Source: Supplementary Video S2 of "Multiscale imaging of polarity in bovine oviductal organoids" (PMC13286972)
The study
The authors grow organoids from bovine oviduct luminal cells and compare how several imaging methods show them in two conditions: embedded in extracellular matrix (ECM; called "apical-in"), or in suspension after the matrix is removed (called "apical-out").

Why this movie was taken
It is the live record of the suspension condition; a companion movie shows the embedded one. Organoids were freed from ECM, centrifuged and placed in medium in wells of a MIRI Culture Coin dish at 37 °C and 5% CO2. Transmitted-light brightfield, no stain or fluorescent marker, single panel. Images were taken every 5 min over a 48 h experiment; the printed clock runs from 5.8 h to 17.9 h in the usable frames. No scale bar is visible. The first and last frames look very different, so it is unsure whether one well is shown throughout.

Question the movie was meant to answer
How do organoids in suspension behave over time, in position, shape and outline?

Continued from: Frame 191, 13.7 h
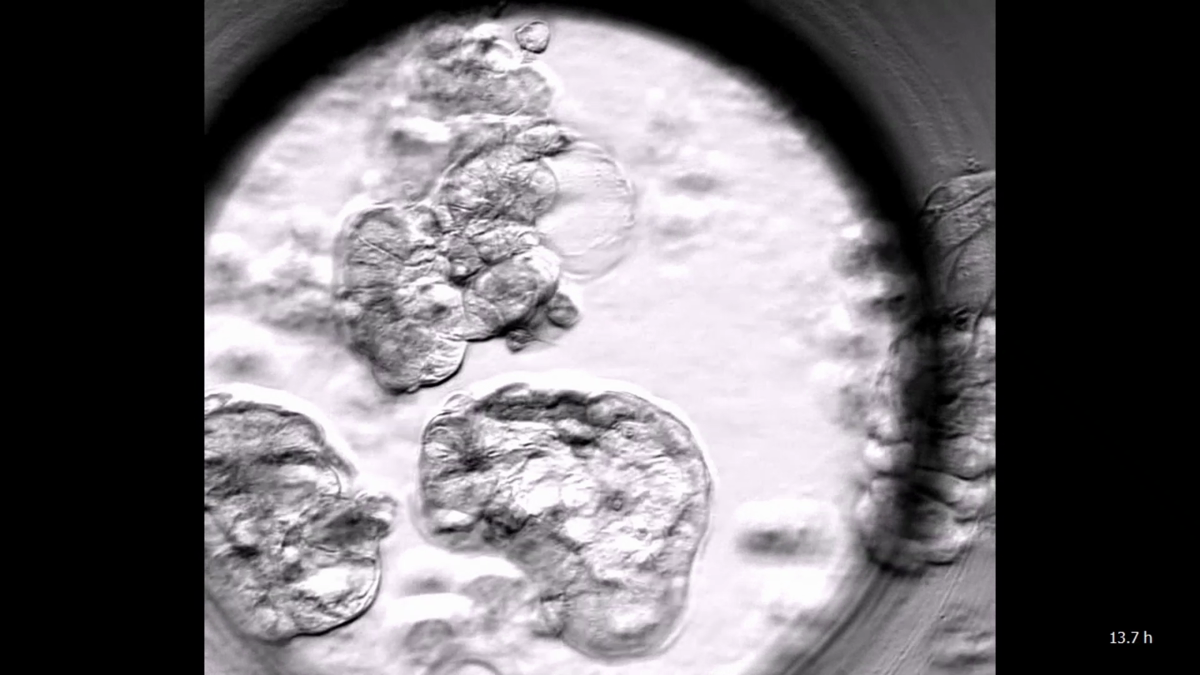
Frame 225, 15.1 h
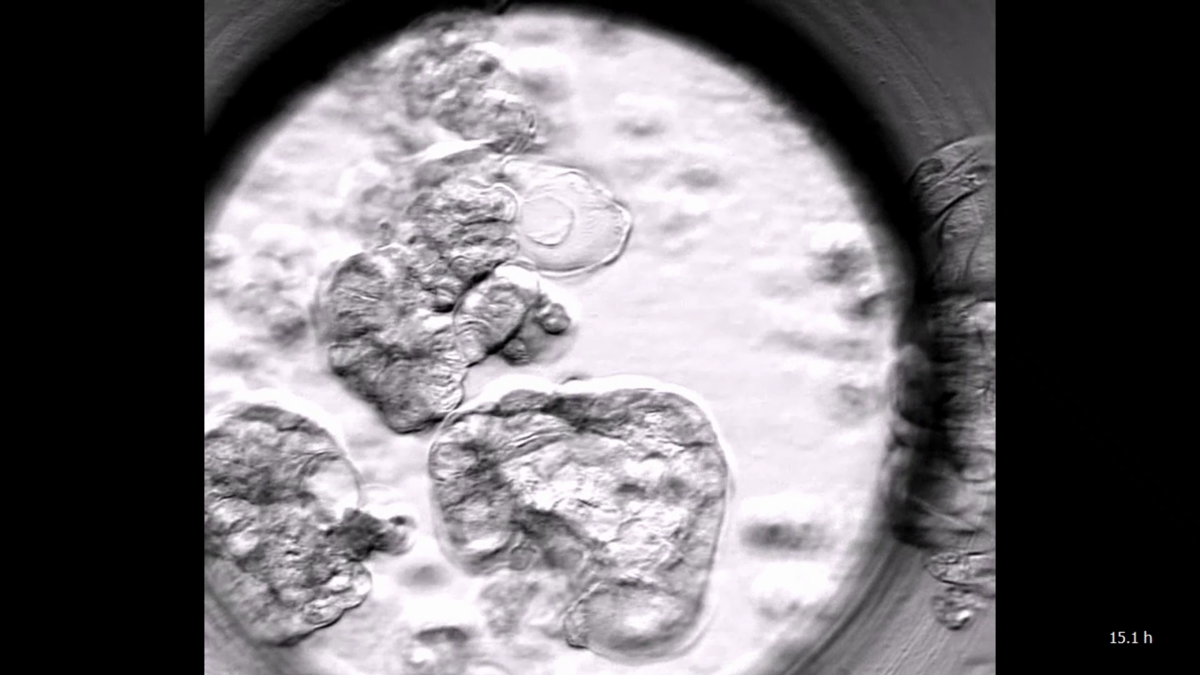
The large cyst empties sharply and then refills. By 13.9 h its outline is about a fifth smaller than at 13.6 h, with a thick wall and folds across the cavity; from then until 15.1 h it regrows steadily by about a fifth. This is its third quick loss, after those near 10.0 and 11.1 h, and each was followed by slow growth. Leakage, resealing and renewed ion-driven water entry would explain the cycle, as in pancreatic organoids that collapse and expand again (PMC7903752); rolling alone would hardly repeat this pattern.

The clear blister on the compact organoid shrinks almost together with the cyst, between 13.7 and 14.0 h, then enlarges until 15.1 h, when its wall encloses a second round vesicle. A shared disturbance is possible, but the blister's loss at 12.4 to 12.6 h came while the cyst was growing, so this may be coincidence. Regrowth makes simple terminal rupture less likely, but does not rule out a giant bleb from injured cells.

The fourth organoid's lower pocket inflates, then shrinks after 14.6 h as another opens beside its cleft; fluid passing between spaces, separate leaks or rolling could do this. The compact organoid meets the cyst again by 14.4 h, without visible fusion. Its fan of elongated cells persists, so local epithelial order survives; polarity remains unresolved.

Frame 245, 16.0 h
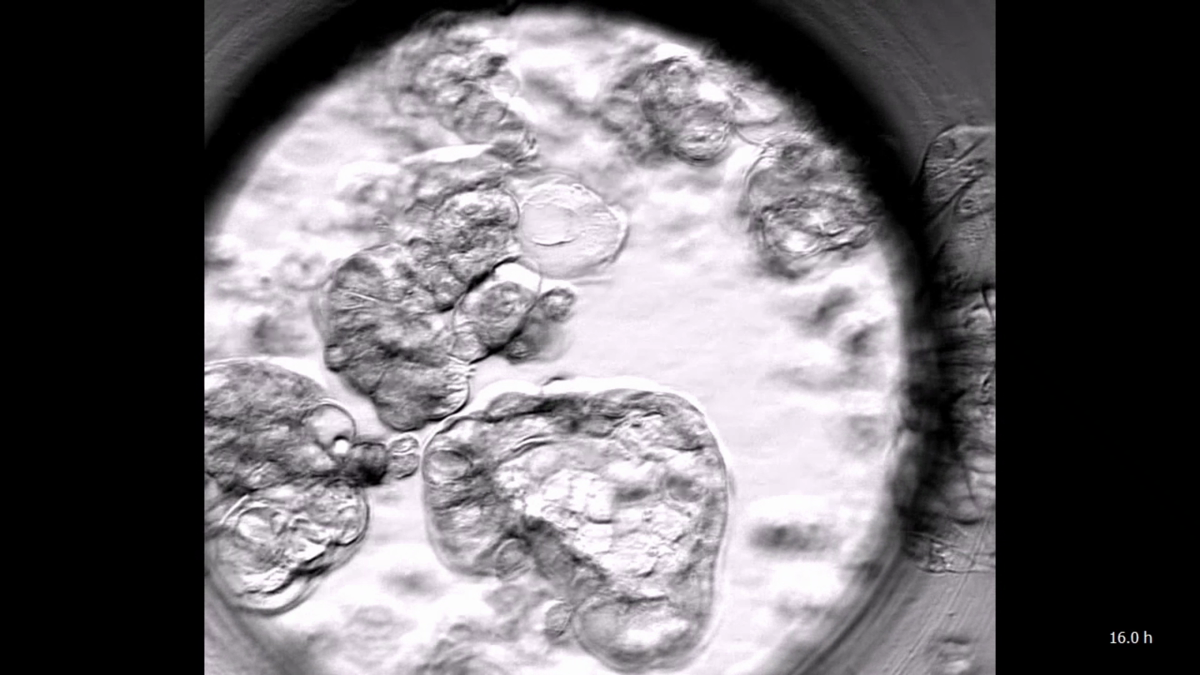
Fluid-filled pockets keep cycling while the large cyst slowly goes on filling, its outline growing by roughly a twentieth as the cavity clears. The compact organoid's blister shrinks abruptly between 15.5 and 15.6 h, its outline crumpling, then partly re-expands with its inner vesicle still visible. This third shrinkage since 12.4 h strengthens the case for leakage, resealing and renewed water entry, though it does not prove an intact epithelium and tilt may still contribute. The cyst does not shrink with it, so this time no common trigger is needed.

The fourth organoid's pocket beside the cleft stays swollen until about 15.6 h, then is much smaller by 15.8 h. Meanwhile its lower lobe rounds up around bright, folded spaces. Fluid moving between compartments would fit, but the organoid also shifts toward the compact one, so turning could reveal both changes. Its dark cell cluster resolves into rounded cells reaching the large cyst, probably extruded or dying but still attached.

Two more organoids appear at the opposite well edge between 15.6 and 15.7 h, while the large cyst scarcely moves. Drift or settling from behind the rim is likely; cilia-driven swimming is possible, but no beating or polarity is resolved.

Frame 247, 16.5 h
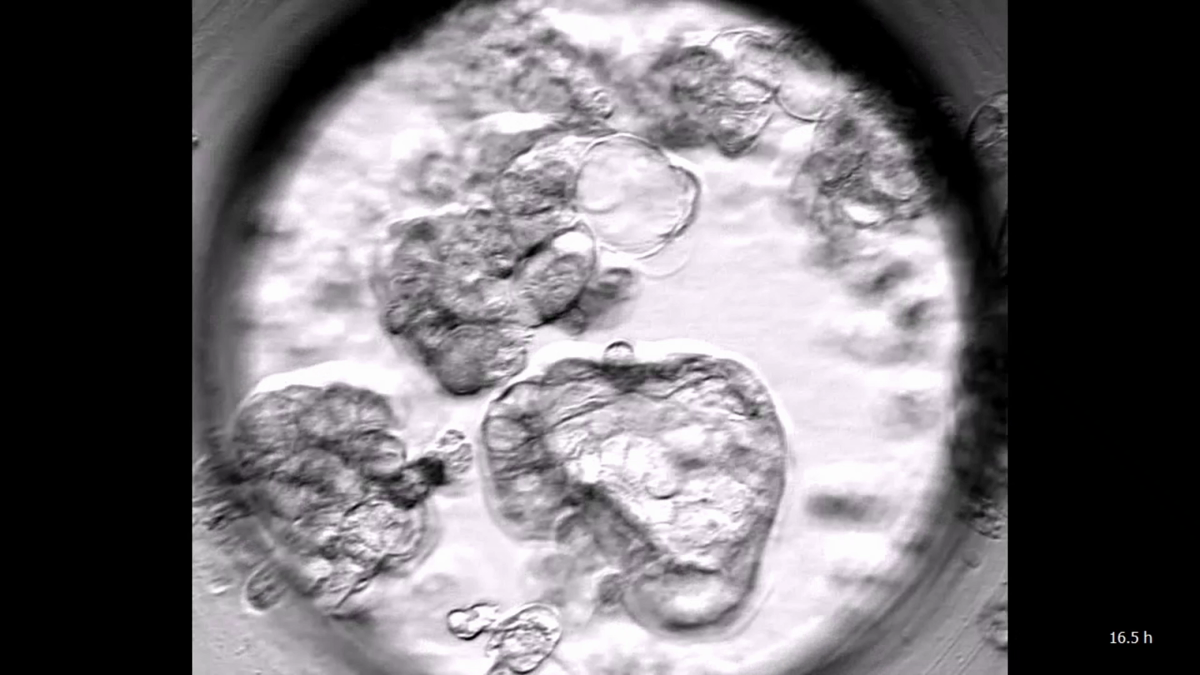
Fluid is still being redistributed within the compact organoid's blister while the main epithelia stay in place. The blister is larger and rounder at 16.5 h, and a nearly circular wall now fills most of it, with fainter membrane outside. The inner vesicle has probably swollen, by ion-driven water entry or fluid passing from the outer space, though tilt could contribute. The record jumps half an hour here, so a leak and refill in between would be missed.

Organoids and well move together, so this common displacement is a shift of the view, not swimming. The large cyst keeps its folded shape and volume, but a small rounded body stands out from its outer wall, probably an extruding cell or a bleb. The fourth organoid's bright spaces are smaller and its surface more cobbled, compatible with fluid loss, turning or a focal change, and its dark cells no longer reach the cyst. The compact organoid's cell fan blurs, probably through focus. Polarity remains unresolved.

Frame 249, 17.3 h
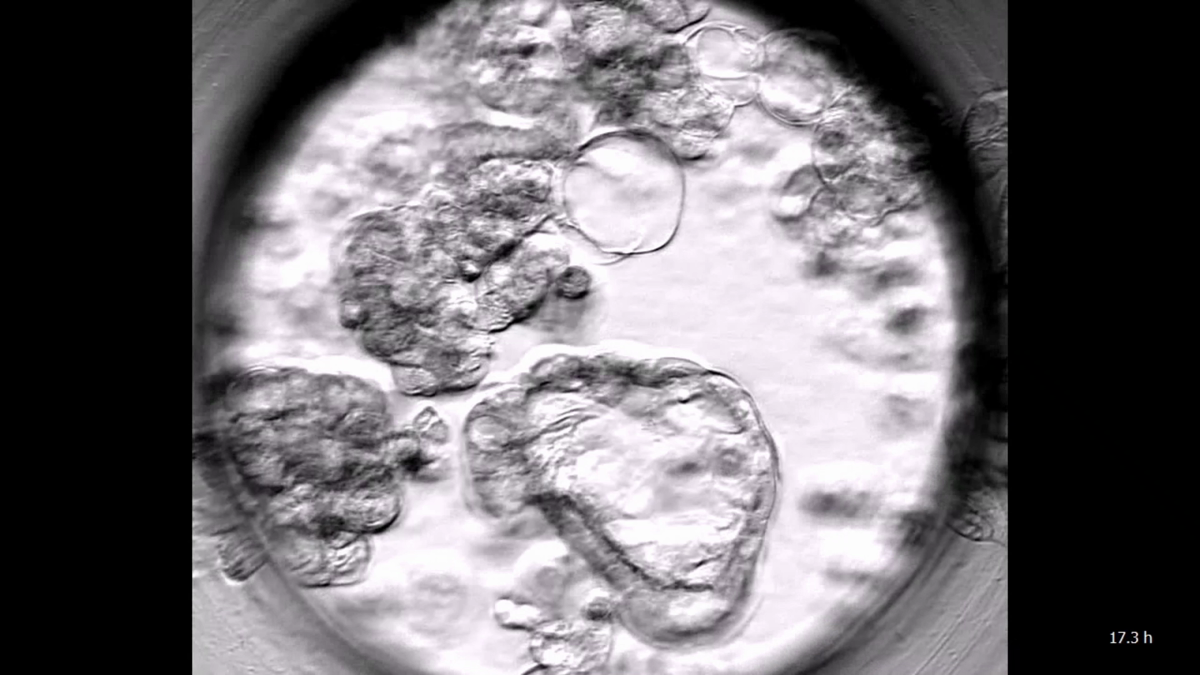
The compact organoid's blister is now a nearly single, taut sphere: the inner vesicle fills nearly all of it, with only slivers of the fainter outer membrane left. Its overall size is much the same as before, so fluid probably passed inward or the outer space leaked, with pressure rounding the wall, though turning may contribute. No image was recorded for the 50 min between 16.5 and 17.3 h, long enough for the quick leaks and partial refilling seen earlier, so steady rounding cannot be assumed. The same organoid loses the clear pocket on its side lobe, and a dark, round cell stands out there, probably extruded or dying but still attached.

The large cyst has much the same volume at both times, while its folded flank becomes a straighter, thick band of epithelium. Contraction or cell elongation could do this, but slight rolling is as likely, since the rounded body on its outer wall also disappears from view.

The compact and fourth organoids shift toward the near well wall while the well stays put, and the latter's bright spaces diminish. Blistered organoids come further into view at the upper rim. Passive drift or cilia could move them; polarity remains unresolved.

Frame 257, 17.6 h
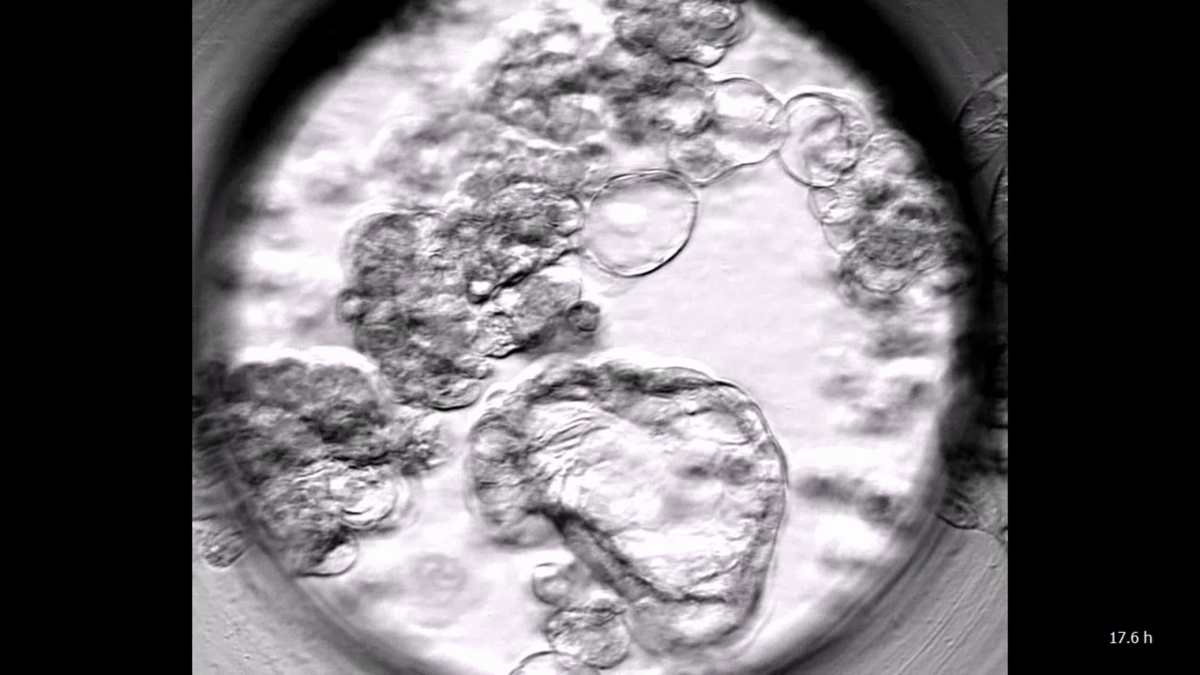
The compact organoid's blister is losing fluid again. It enlarges slightly until 17.4 h, shrinks abruptly by 17.5 h, then partly recovers into a flattened oval as the outer membrane becomes hard to see. Leakage followed by resealing and renewed water entry would fit the earlier cycles. The blistered organoid approaching from the upper rim may also press on it, and tilt could exaggerate the change.

That organoid and its neighbours move inward mostly between 17.4 and 17.5 h, while the well and large cyst stay nearly still. Local flow, settling or cilia-driven movement could carry them. Their thin-walled blisters suggest that abnormal fluid pockets are common here; one shows a fold or cell mass inside by 17.6 h.

The fourth organoid exposes a bright, rounded pocket in its lower lobe, through filling or rolling. The large cyst keeps its volume and folded wall, and the compact organoid retains its dark, round cell. Polarity remains unresolved.

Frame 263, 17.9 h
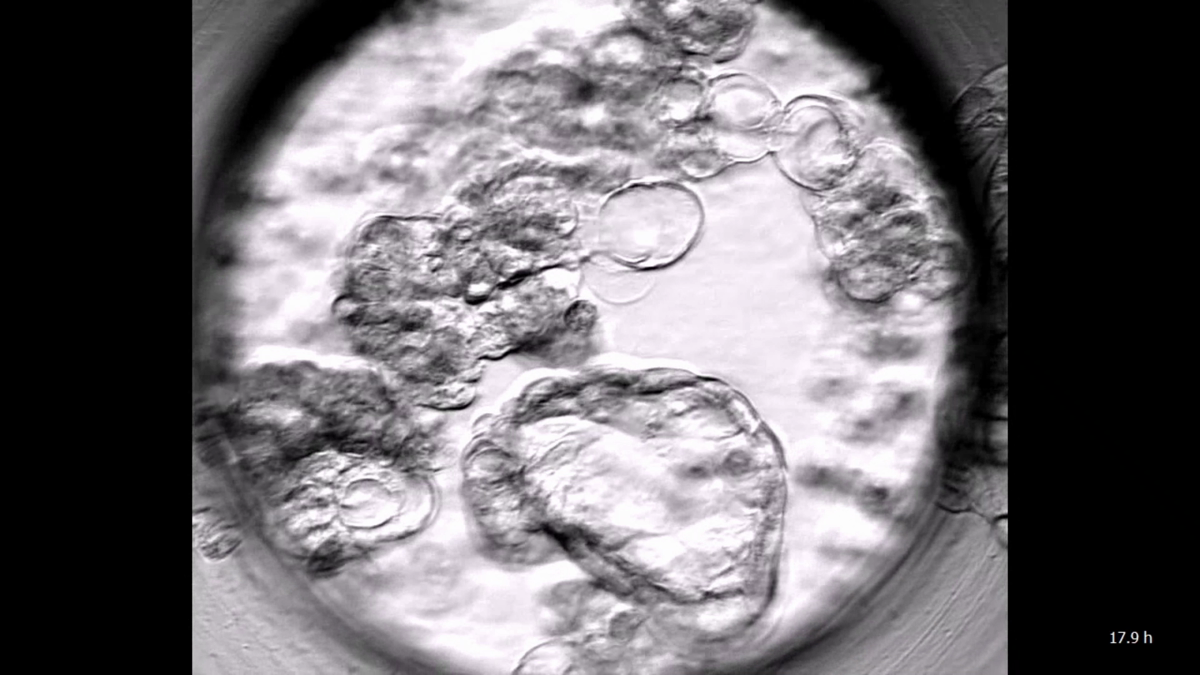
The fourth organoid's lower lobe is becoming a fluid-filled pocket with a vesicle inside. Its bright space broadens through the interval, and by 17.9 h a round inner wall sits within a thin outer margin, the nested arrangement already seen in the compact organoid. Ion-driven water entry between epithelial layers, or into giant blebs, could build it, though turning may expose it. Rolling gains support because the small blister at this organoid's lower edge gives way abruptly, between 17.7 and 17.8 h, to a dark cell cluster; rupture and cell extrusion would be an alternative.

The compact organoid's blister narrows slightly and draws away from the cell mass, while a faint second sac emerges beneath it. The outer membrane that seemed lost may simply have been out of view.

The large cyst holds its volume, and small vesicle-bearing clusters beside its folded flank blur and move partly beneath it. Cohesion persists in suspension, but polarity reversal remains unproven.

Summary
Oviduct organoids are single-layered epithelia. Junctions hold the cells together, and ion transport into a sealed cavity draws in water. Removing the matrix takes away a basal anchorage and orientation cue, leaving the tissue free to drift, roll and reshape. At 5.8 h one organoid is an inflated, smooth-walled cyst and another is cobbled. Loosely held cells come off the other organoids by 8.1 h, and more organoids enter view by 8.8 h. Neighbours touch and part (8.8–9.5 h) without fusing. The large cyst swells until 9.9 h, then loses more than a quarter of its outline area within 5 min and folds. It partly refills and falls again at 11.1–11.5 h and at 13.6–13.9 h, each time regrowing slowly, and it stays cohesive to 17.9 h. Clear, thin-walled pockets also swell and shrink on other organoids, one as early as 7.2–8.6 h and many after 10 h, with nested vesicles clear by 15.1 h. The compact organoid keeps a fan of elongated cells until about 16.0 h, so local epithelial order outlasts matrix loss for hours, though later focus obscures it.

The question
The movie answers partly. Position is clear: organoids shift in brief steps, roll, meet and separate (8.7–9.5 h, 17.4–17.5 h), sometimes while neighbours stay still, so the displacement is not only view drift. In the companion embedded movie (18.1–34.7 h) the organoid in view stays in place, though it covers later hours. What drives the movement, flow, settling or cilia, is not resolved at one image per 5 min. Shape and outline are also informative: the large cyst goes from smooth and inflated (5.8, 9.1 h) to folded, indented and cyclically refilling (10.1–16.0 h), while others become lobed and blistered (12.7, 16.0, 17.9 h). Rolling and focus confound many finer changes. Apical-out polarity is not shown; in endometrial organoids all were of mixed polarity after one day in suspension and most apical-out only by day 4 (PMC10959009), so reversal could be under way unseen. The usable record covers only about 12 of 48 h, with a 50 min gap after 16.5 h. Gradual change up to 16.0 h, and the same organoids recognizable after the view shift at 16.5 h, suggest one well.

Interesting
First, the large cyst repeatedly swells slowly and empties fast (9.9–10.0, 11.1–11.5, 13.6–13.9 h), losing about a fifth to a quarter of its outline each time. Pancreatic organoids show similar oscillations, explained by pressure opening the cell layer (PMC7903752). I am fairly sure of the cycles; leakage is inferred and contraction may help. Fluorescent dextran, ZO-1 or E-cadherin imaging, and CFTR or myosin inhibition would separate these.

Second, the compact organoid's blister also cycles (losses at 12.4–12.6, 13.7–14.0, 15.5–15.6 and 17.4–17.5 h). Only one loss clearly coincides with the cyst's, so local leaks seem likelier than one shared trigger, but giant blebs on injured cells remain possible. Confocal stacks with membrane and viability dyes, in many wells with logged osmolality, would test this.

Third, vesicles nest inside blisters on two organoids (15.1–16.5 h, 17.9 h). Fluid may be separating two layers, but overlapping sacs could look similar, so confidence is low to moderate. Optical sections stained for ZO-1, acetylated tubulin and laminin would show which face lines each space.

